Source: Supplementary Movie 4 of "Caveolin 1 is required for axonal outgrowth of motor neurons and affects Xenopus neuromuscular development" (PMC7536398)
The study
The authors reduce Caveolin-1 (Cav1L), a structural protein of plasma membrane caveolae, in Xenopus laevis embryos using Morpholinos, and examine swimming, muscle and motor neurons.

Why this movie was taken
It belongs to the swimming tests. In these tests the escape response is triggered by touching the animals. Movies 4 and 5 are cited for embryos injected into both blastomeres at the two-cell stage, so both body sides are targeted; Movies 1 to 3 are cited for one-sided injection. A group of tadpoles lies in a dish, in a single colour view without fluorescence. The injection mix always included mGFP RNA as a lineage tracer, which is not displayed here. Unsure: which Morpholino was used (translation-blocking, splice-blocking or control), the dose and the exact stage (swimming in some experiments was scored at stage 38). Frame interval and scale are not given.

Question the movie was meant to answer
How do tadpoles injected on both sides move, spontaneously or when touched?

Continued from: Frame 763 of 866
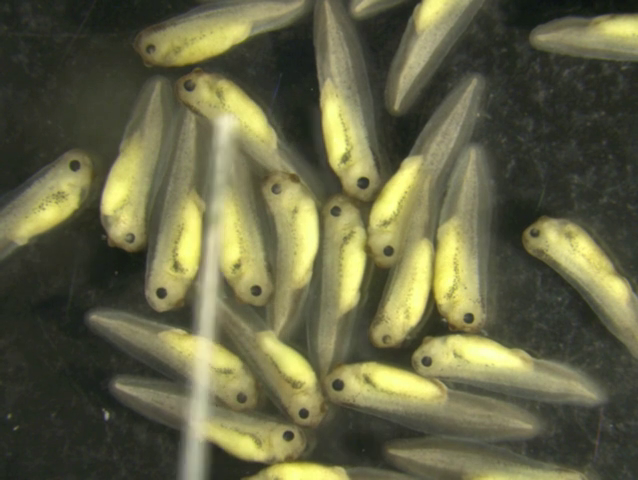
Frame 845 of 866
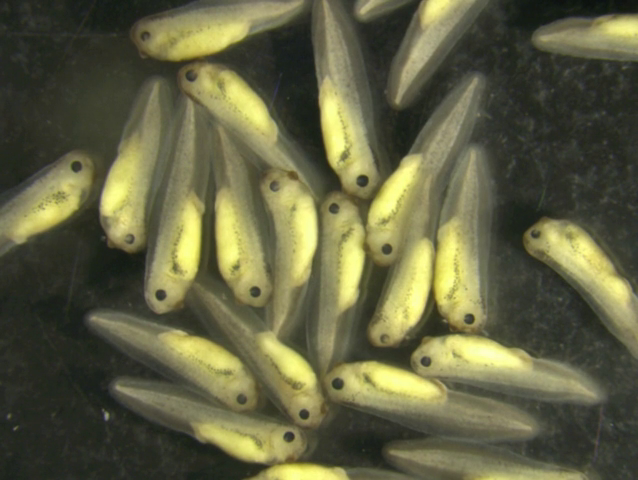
The escape system stays silent after touching ends, so the curved tadpole's late response, left open in the last note, never comes. Once the glass is gone, it slips slightly, and more and more slowly, with its curve unchanged. A first bend followed by an opposite one would be quick, so this fits a body settling.

The outer tadpole beyond its head moves differently: its head swings gradually toward its back while its tail barely moves, speeding up after the glass has left. No trunk bend drives it, so rhythmic myotome contraction is unlikely. In other work, skin cilia at this age drive surface mucus tailward (PMC8699619), and slightly younger tadpoles glide on them (PMC6168554). This animal was already creeping before the glass first appeared, so its cilia probably turn it now, with lingering water currents as an alternative.

The remaining animals stay in place apart from creeping by about 1% of a body length. They keep smooth outlines and show no spontaneous swims. Both touch-evoked and spontaneous swimming are therefore absent here, which fits a shared motor or muscle fault but does not exclude anaesthesia, or show that Caveolin-1 loss is responsible without matched controls.

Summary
In normal tadpoles of this age, touch excites Rohon-Beard or trigeminal endings. Spinal interneurons then drive left and right motor neurons alternately, and acetylcholine makes the myotomes contract, sending bends tailward. Here that system produced no visible swim. The tadpoles lay without swimming at the start (frame 1). A glass probe then worked over many animals' bellies, flanks, backs and heads (about frames 85–763), including repeat tests (frames 559 and 755) and a tadpole clear of the group (frame 577 onward). Several bodies jumped suddenly while the tip stayed nearly in place (frames 87, 211, 251, 263, 361, 455, 577 and 747). Most kept their shape, so rounded bellies and flanks slipping from under the glass explain them best. Blurred tails (frames 275 and 361) could hide a brief twitch, but no alternating bends followed. After the probe left, no delayed swim appeared (frames 763–865).

From the first frames, before the probe arrives, some untouched tadpoles also creep smoothly with unbent bodies, by about 5% of a body length by frame 351. They move in differing directions, so surface cilia are probably moving them while the swimming muscle stays silent.

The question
The movie answers this partly. These tadpoles show neither spontaneous swimming nor a touch-evoked escape; they are pushed, dragged or squeezed aside, and some creep slowly. The clearest evidence is the repeated testing in frames 225–275 and 500–559, the isolated tadpole in frames 571–617 and the quiet ending. In another movie of the same study, tadpoles of similar appearance, also lying on their sides and touched with a glass rod, coil and leave within a few frames of the first bend. So a swim would have been unmistakable in this view. Small twitches are not excluded, because animals on their sides would bend toward or away from the viewer, a blurred tail precedes swimming in that other movie, and some contacts are uncertain.

The movie does not identify the fault as sensory, spinal, junctional or muscular. Nor does it show that Caveolin-1 loss is the cause, since the treatment in neither movie is stated and anaesthesia remains possible.

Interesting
1. Creeping without muscle. Before they are disturbed, three animals facing different ways (one at the left edge of the group, the outer one at its far side and the curved one near the centre) each advance roughly head-first by about 5% of their length between frames 1 and 351. A fourth, at the far left, mainly turns its head toward its belly side, by about an eighth of a length over the whole movie. A single water current would not readily produce this. Tadpoles slightly younger than these glide on their multiciliated skin cells (PMC6168554), so the cilia probably still beat despite motor silence. An untouched tadpole in the other movie also glides head-first, so the creep is not special to these animals. I am confident of the creep, moderately of the cause. Bead tracking, high-speed cilia imaging and removal of ciliary beating would test it.

2. Silence with well-formed bodies. Most tails look well developed, suggesting failed function rather than missing trunk or tail. I am moderately confident, since myotome structure is not resolved. Ventral-root recordings, direct muscle stimulation, and acetylcholine-receptor and motor-axon labelling would locate the block; matched controls and Morpholino-resistant rescue would test its cause. High-speed side views would show whether the sudden jumps contain a twitch.

3. One pale eye. One tadpole has a pale visible eye but a pigmented flank (frames 1, 671), suggesting a local defect in retinal pigment epithelium or delayed eye development. The paleness is clear, but its link to injection is speculative. Checking the other eye, mGFP distribution, eye sections and its frequency in controls would help.

